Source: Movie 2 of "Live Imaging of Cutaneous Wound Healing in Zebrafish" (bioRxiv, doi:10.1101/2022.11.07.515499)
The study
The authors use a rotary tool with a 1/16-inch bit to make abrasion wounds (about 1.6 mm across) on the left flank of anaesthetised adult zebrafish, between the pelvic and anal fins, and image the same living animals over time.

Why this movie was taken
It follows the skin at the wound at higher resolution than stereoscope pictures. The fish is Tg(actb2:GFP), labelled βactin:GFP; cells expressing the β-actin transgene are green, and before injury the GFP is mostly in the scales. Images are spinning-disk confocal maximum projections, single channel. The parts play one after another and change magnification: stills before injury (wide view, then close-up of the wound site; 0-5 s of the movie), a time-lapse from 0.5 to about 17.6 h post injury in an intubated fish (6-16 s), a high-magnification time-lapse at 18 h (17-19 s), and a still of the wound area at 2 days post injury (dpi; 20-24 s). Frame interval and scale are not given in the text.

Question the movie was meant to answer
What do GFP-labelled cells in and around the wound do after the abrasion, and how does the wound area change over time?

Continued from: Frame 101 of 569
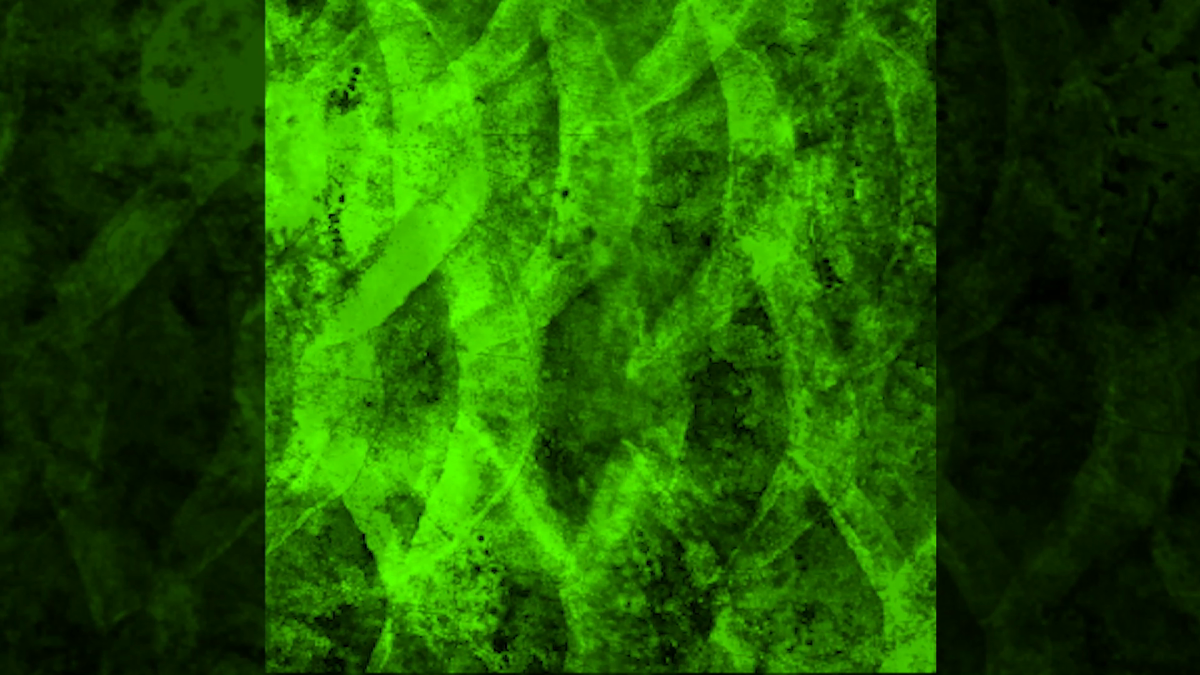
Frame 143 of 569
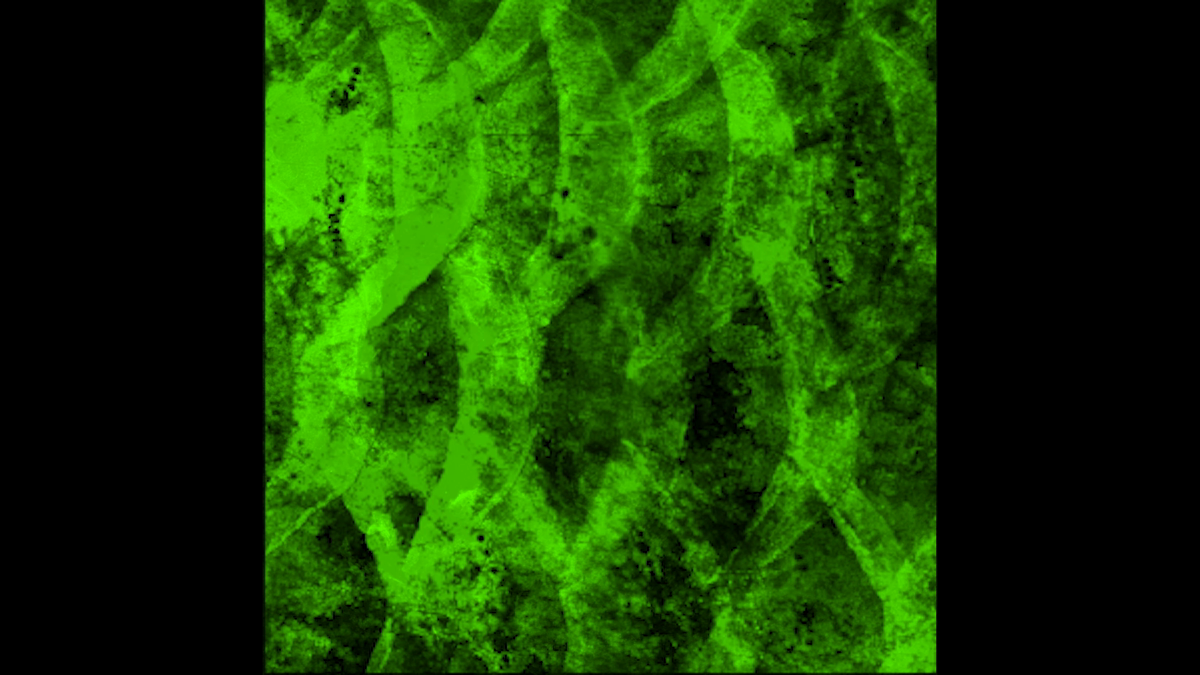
The skin shown is still uninjured and did nothing: the dissolve into the close-up finishes early in this interval, a held still fills the middle, and the dimming at the end is not loss of GFP, because the bands and the bright patch fade together while faint new curved edges appear across the oblique band without matching the lattice. The next view, probably the first after abrasion, is starting to blend in, so nothing about the wound can be read yet.

With the old view gone, the baseline is clear: the core of the ragged rear area is nearly GFP-free, about a quarter as bright as the granular tissue along its rear side. Intact skin therefore already contains a patch that would pass for a small wound. Next to the front row of dark spots, dark branching strands spread through labelled tissue. This fits pigment-cell processes, although unlabelled nerves or cell gaps could look similar. The bright patch and oblique band are flat and saturated, so a partial loss of GFP there after injury could be missed.

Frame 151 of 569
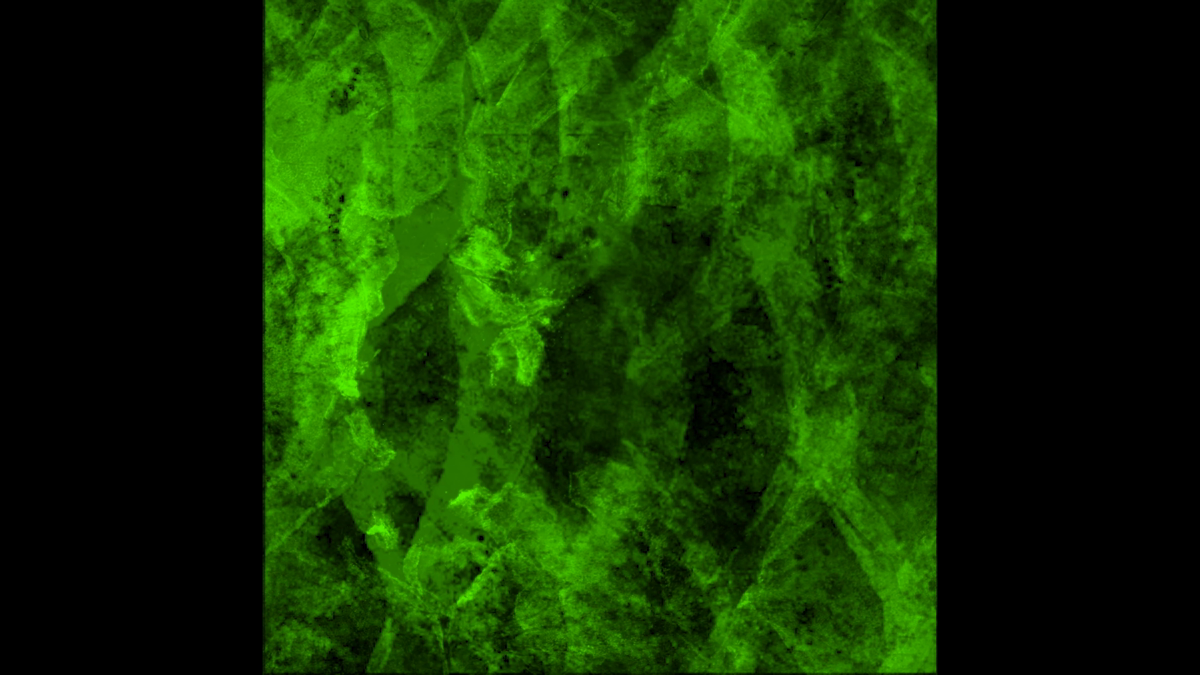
The skin has now been wounded: the intact still is dissolving into the first view after abrasion, about 0.5 h post injury. Nearly all the change is the blend, since the emerging margins and fragments hold still until the last frame, when skin dorsal to the wound first shifts rearward.

What emerges is torn tissue. Labelled skin toward the front now ends in a jagged, bright margin, and crumpled GFP-positive fragments lie farther back, with a few more near the ventral edge. The uppermost is not isolated: it is the bright end of a dim tongue of dorsal skin, separated from the skin in front of it by a narrow, nearly GFP-free cleft. Elsewhere the old oblique band fades evenly with almost no new texture added, so the injured skin there probably has little GFP. The tool likely stripped scales with their labelled linings, and the fragments may be scale or epidermal remnants. They look brighter probably because tissue is folded or piled up, though retracted living epidermis could look similar.

The faint curved edges noted last time now fit this margin. The lattice toward the rear still mixes both views, so the wound's full extent cannot be read yet.

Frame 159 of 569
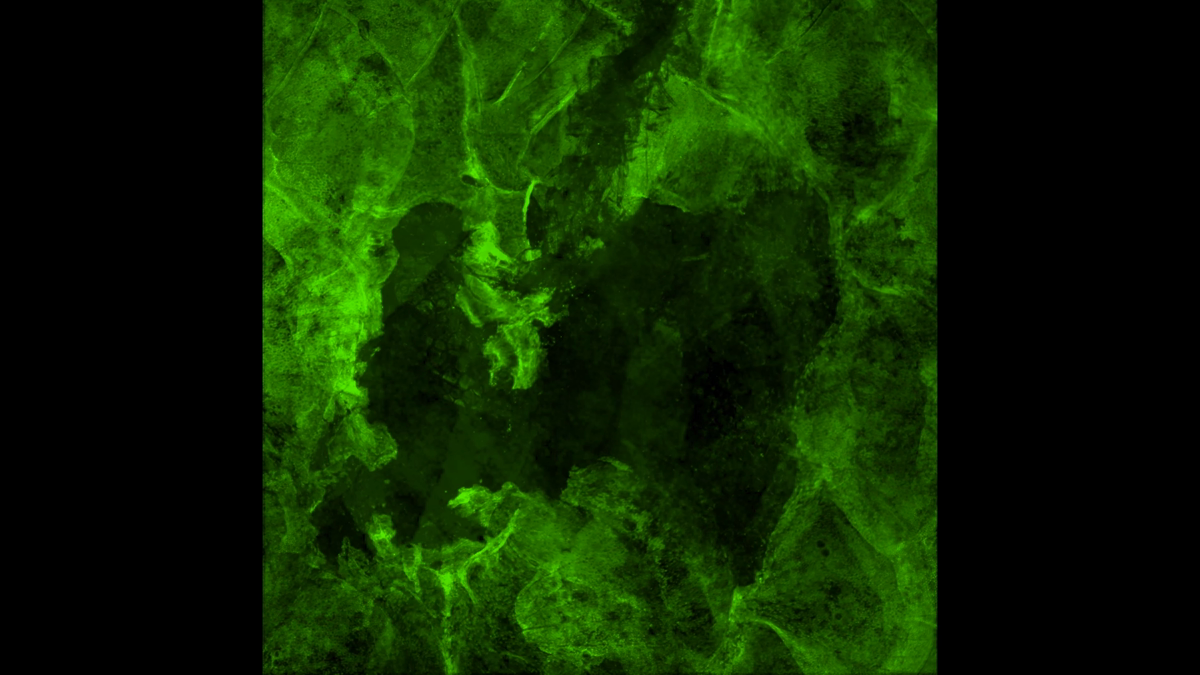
The epidermis is already closing part of the wound, within the first half hour or so of filming. Dorsally, the sheet of skin in front of the narrow cleft moves rearward across it and joins the tongue of dorsal skin carrying the uppermost fragment. Most of the crossing takes only a few frames, roughly a quarter of an hour if playback is uniform, and leaves a bright seam with a pinhole. Ventrally, separate flaps draw together into a bright, branching ridge. The fading old view partly hides this, but seam and ridge belong to the new one. In other adult zebrafish wounds, leading keratinocytes protrude within 5 minutes and sheets advance at about 250-500 µm/h (PMC5927524), so collective keratinocyte migration is the likely cause.

The main gap, several former scale territories wide, barely shrinks. Its front edge is jagged, as torn or folded tissue would be, while the rear edge includes smooth, fixed arcs, suggesting that some scales there came out whole along their pockets. A dim strip dorsally, between labelled scales, stays open and may mark a displaced or missing scale.

Inside, GFP is very low, although unlabelled dermis or cells could be present. Small bright points near the fragments could be debris, surviving cells or early leukocytes.

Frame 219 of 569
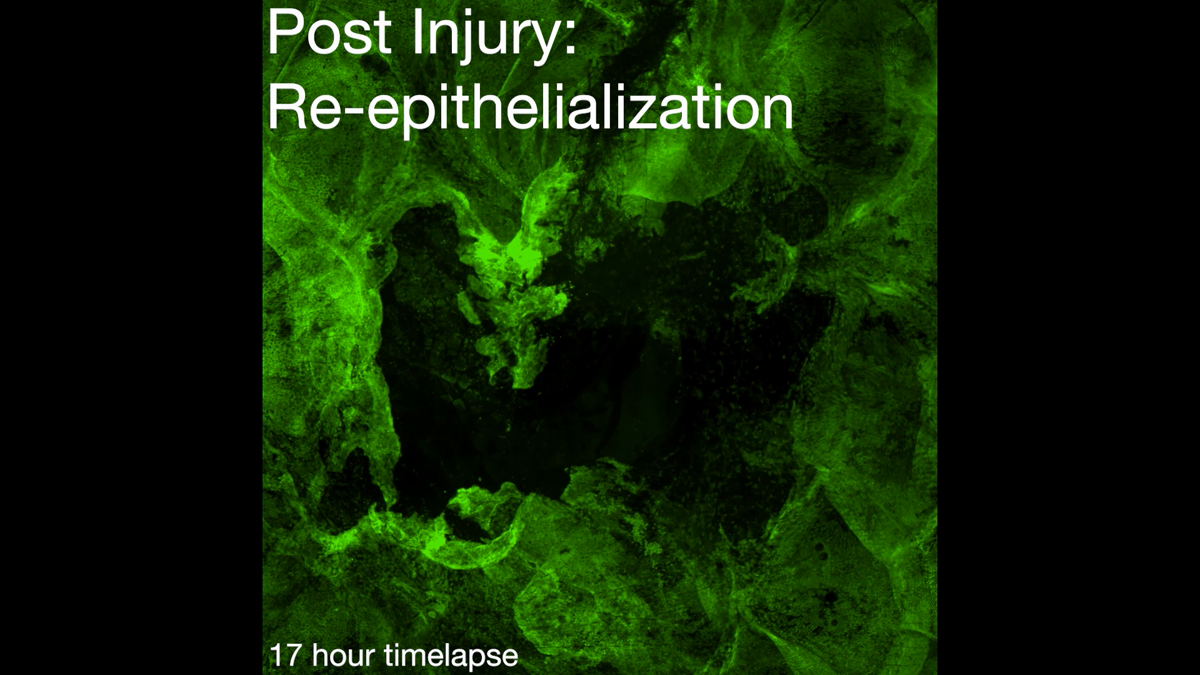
The epidermis keeps re-covering the wound, moving in as connected sheets over roughly 1 to 5 h after injury, if playback is uniform. The dorsal margin pushes ventrally in a deepening V onto the bright fragments, the front flap extends ventrally and almost closes off a small pocket, and a tongue emerges from the rear margin and reaches forward. Small fronds and a lobe also appear rear-ventrally. The dim polygonal outlines in the wound bed stay put, so this is not drift of the fish. The moving margins are probably keratinocyte sheets. The GFP-poor area falls by about 15-20%.

Behind the dorsal and rear fronts, streaks converge on the advancing points, and fine texture in the dorsal skin streams steadily toward the wound. Tissue well behind the edge is thus moving too. In other adult zebrafish wounds, keratinocytes behind the edge intercalate, flatten and elongate, which is thought to drive the sheet forward (PMC5927524). Brightening where dorsal tissue meets the fragments probably reflects piling up, though increased expression is possible.

Advance is uneven and the centre remains largely GFP-poor. The granular signal toward the rear could be leukocytes, debris or loose skin cells.

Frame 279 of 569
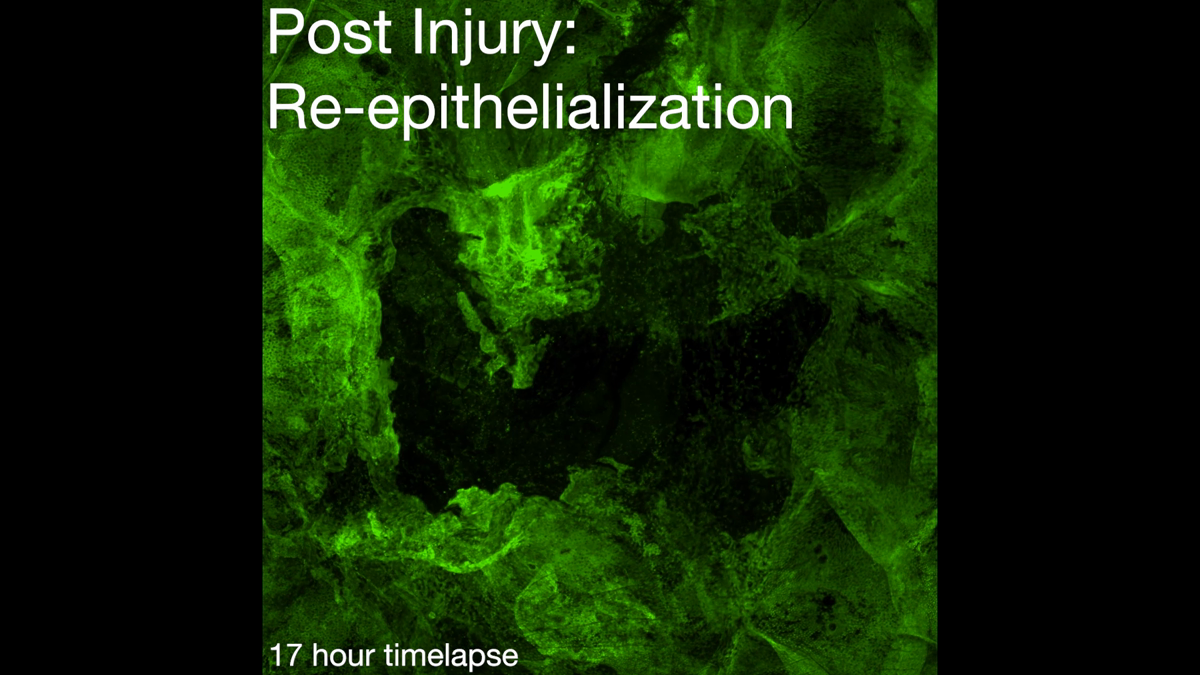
The epidermis keeps closing the wound, with fronts joining into a more continuous sheet, and the GFP-poor area falls by about a sixth. Early in the interval, the edge of the V-shaped dorsal margin draws back to a nearly straight line within about 40 minutes, while the bright mass below becomes a streaked sheet that stays attached. Dorsal skin farther back does not spring back with it: its ventral streaming continues briefly, then nearly stops. This is therefore not a wholesale elastic recoil of the dorsal skin. Either the thin tip of an overlying dim sheet let go and retracted, uncovering brighter tissue, or bright piled-up cells spread dorsally across it.

That sheet then surrounds the upper fragments and, late on, pushes a rounded lobe rearward. The lower fragment changes little, but its straight lower end may be a stitching seam, so nothing can be said about anchoring.

The rear tongue fans forward as a dimmer, mesh-like sheet and meets dorsal tissue, leaving a small round pocket uncovered. Its texture could reflect thinly spread cells or mixed GFP levels. The slit-like ventral gap largely fills, whereas the pocket behind the front flap only shrinks. The long front edge barely advances, so closure depends on local tongues, and the centre still lacks a continuous labelled sheet.

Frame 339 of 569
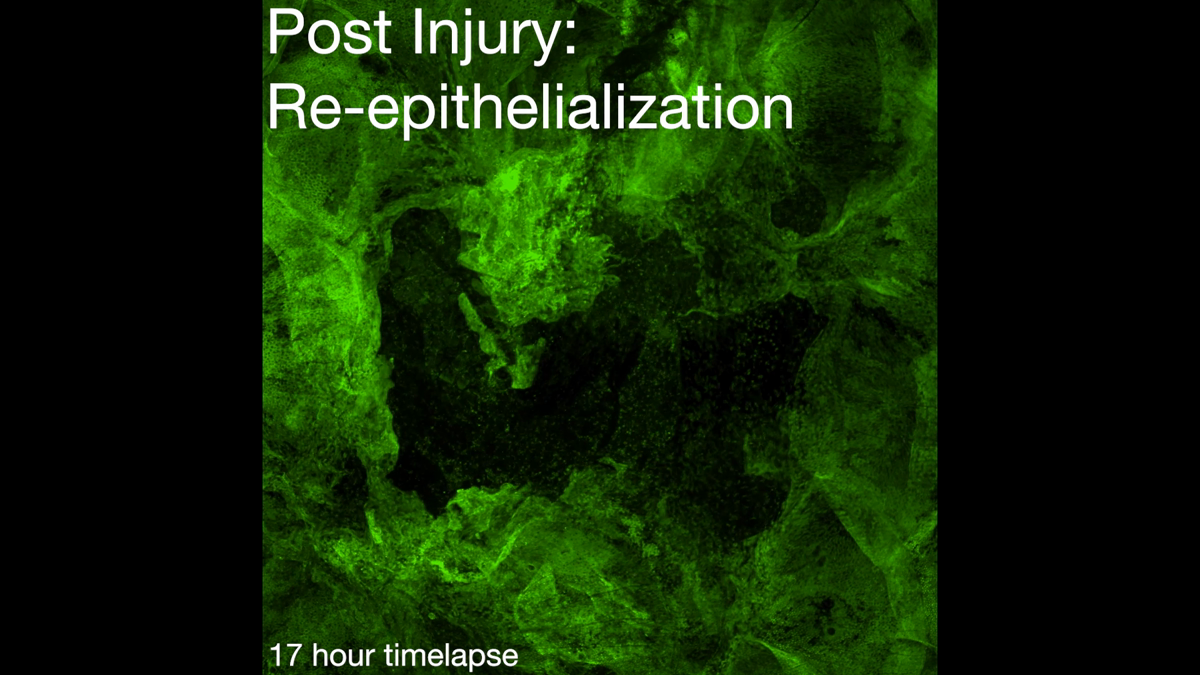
The epidermis nearly stops shrinking the wound and mostly spreads and reshapes what has already moved in. If playback is uniform, this is roughly 9.5 to 14 h after injury. The GFP-poor area falls by a tenth at most. The main exception is the dorsal sheet, whose rounded lobe keeps moving rearward early on, then slows as its edge frays into fine projections. Its streaks soften into more even signal, as expected if piled cells spread out; partial loss of GFP could also contribute. The bright ventral ridge likewise flattens. The rear mesh-like sheet dims but keeps a thin forward strand, probably because its cells are stretched or sparse, though some may have withdrawn. The front edge and the lower fragment barely move, and the small dorsal-rear pocket stays open.

Fine GFP points nearly double in the wound centre, away from any advancing edge. Infiltrating leukocytes are a plausible source: in a companion fish with labelled neutrophils, such cells fill a similar wound bed over the same hours. Debris, or bright cells scattered in a dim epidermal layer, would look similar at this resolution. The centre still lacks a continuous labelled sheet, although unlabelled keratinocytes could already cover it.

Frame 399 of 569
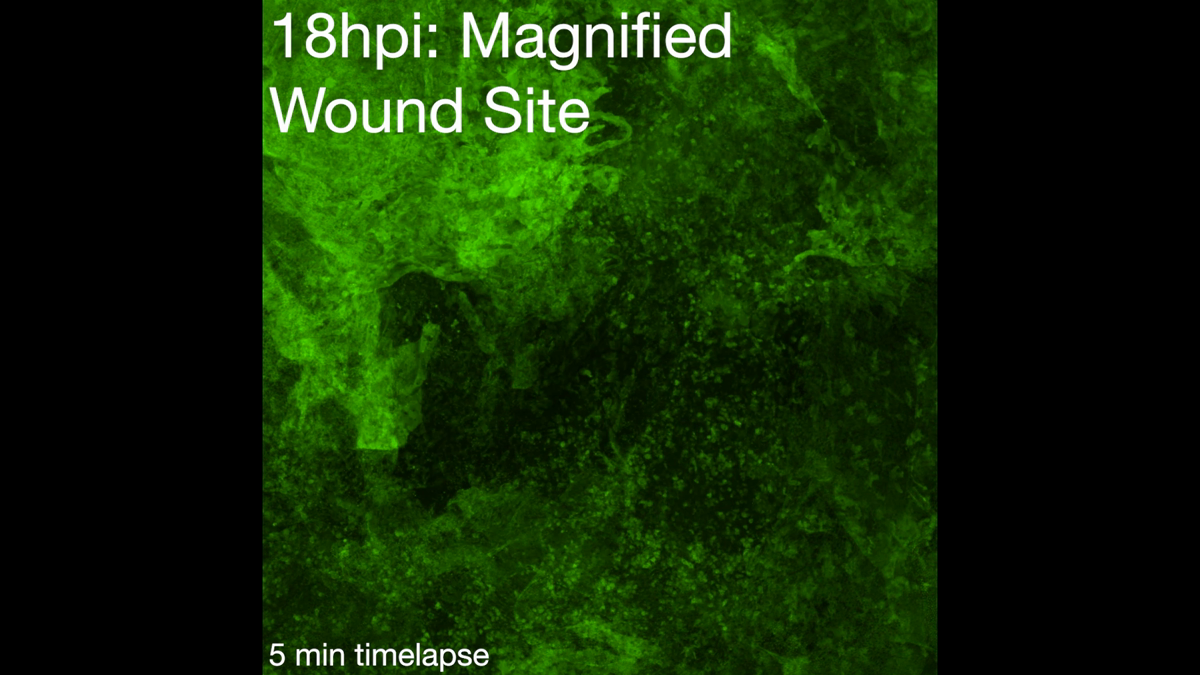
The labelled epidermis has stalled by the end of the long time-lapse. The GFP-poor area no longer shrinks, the front edge barely moves, and the sheet around the upper fragments only frays a little further at its rear edge, while the centre still lacks a continuous labelled layer. Fine GFP points in the centre keep increasing slightly, so cells are still arriving or lighting up after the sheets have stopped. The scene then dissolves into an 18 h view of the same tissue at about 2.5 times the magnification, so the sheet's apparent expansion and the burst of points are magnification, not sudden migration.

The closer view shows many points as separate, cell-sized bodies, some rounded and others irregular, densest behind the sheet and ventrally. They are thus more likely cells than debris. Infiltrating leukocytes fit, but high-expressing keratinocytes within a dimmer epidermis could look the same; their motion over the coming minutes should help.

The sheet's rear edge carries looped, thin extensions, perhaps loosened or protruding cells. The lower fragment ends in an unusually straight edge, probably a tile seam.

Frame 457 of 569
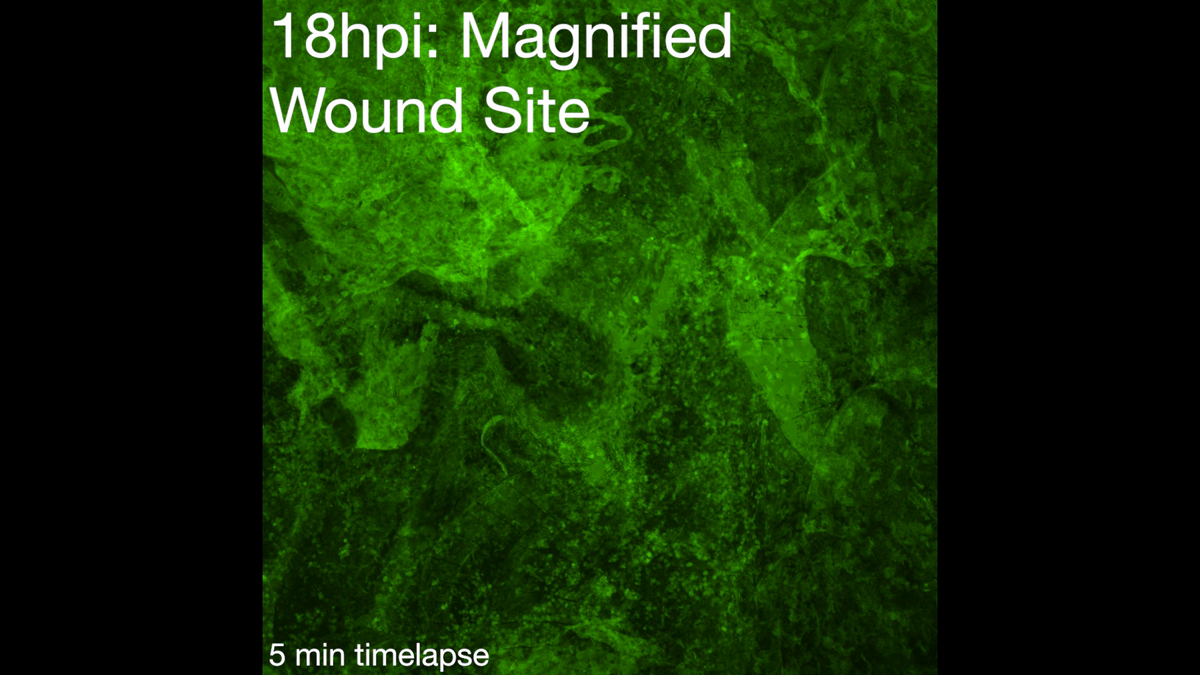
The wound bed at 18 h is occupied by many separate GFP-positive cells, and the rounded ones are mobile while the epithelium around them holds still. Over a time-lapse captioned as 5 minutes, about two in five of the bodies that can be followed in the ventral, front and upper bed shift by more than half a cell width, against about 3% of features in the sheet. Their directions differ, and the sheet margin, its loops and a forked strand stay put, so drift of the fish is excluded. Other bodies, irregular and mostly toward the rear, hardly move, so the population is mixed. The mobile cells are probably infiltrating leukocytes such as neutrophils or macrophages rather than keratinocytes fixed in a sheet, though one channel cannot identify them; the still ones could be scattered keratinocytes or other resident cells. Cells cluster around the strand, possibly a vessel or nerve, but no cell is seen leaving it.

The unchanged loops argue against my suggestion of active protrusions, at least over minutes; they are probably loosened or stretched tissue.

At the end, the broad bands and new curved strand come from a dissolve, probably into the 2 dpi still, so they are not sudden closure. Some bands resemble scale margins, but regrowth cannot be judged until the blend clears.

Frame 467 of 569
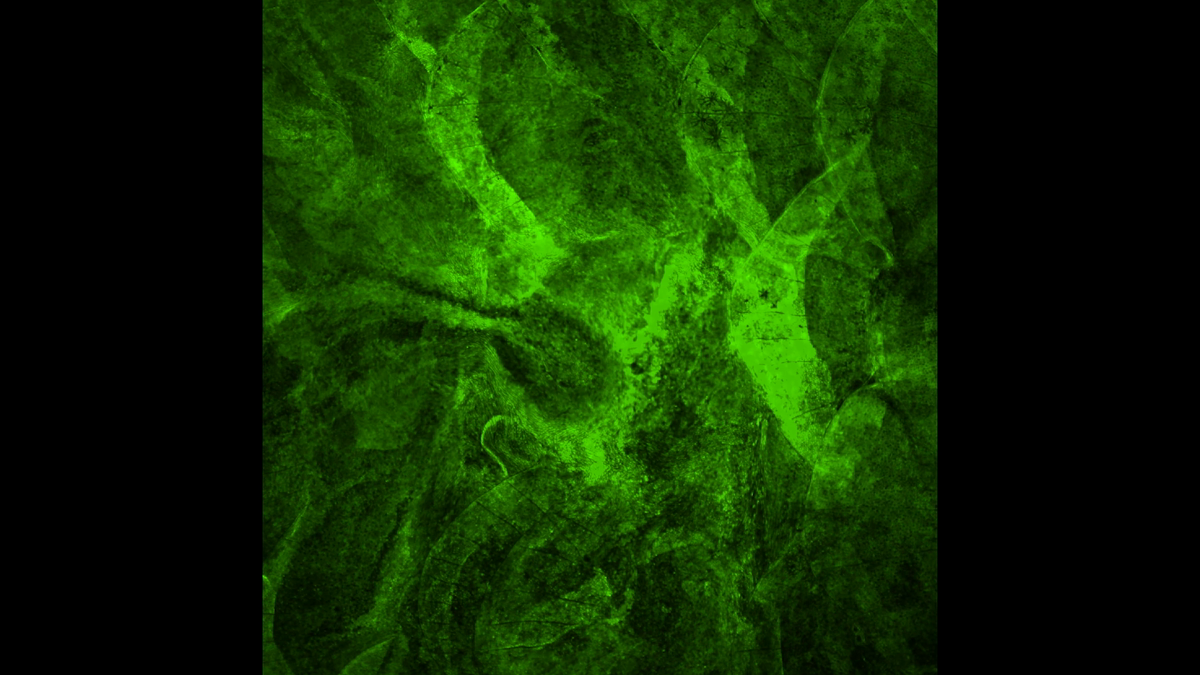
By 2 dpi the wound area has been substantially remodelled. The change appears gradual only because the 18 h view is dissolving into what is probably the 2 dpi still, so about a day and a half of repair is compressed into a blend. The two views also differ in magnification: the incoming scale bands are about as wide and as far apart as in the pre-injury close-up, so this is a wider field than the 18 h view. The separate, cell-sized GFP bodies fade with the old view and finer signal replaces them, but the same cells would look finer in a wider field. Clearance of leukocytes as inflammation resolves is possible, and this comparison cannot show it. The looped sheet margin and lower fragment have no obvious counterpart in the incoming view, suggesting that this tissue was shed or remodelled.

Smooth GFP bands with thin, sharp edges now dominate, probably scale margins. They could belong to surviving scales, and nothing yet shows regeneration. Toward the front, streaks converge on a dark cleft beside a dim oval area, as folded or tensioned skin might look. The centre remains patchy in GFP, but unlabelled epidermis may cover it, so complete closure cannot be judged.

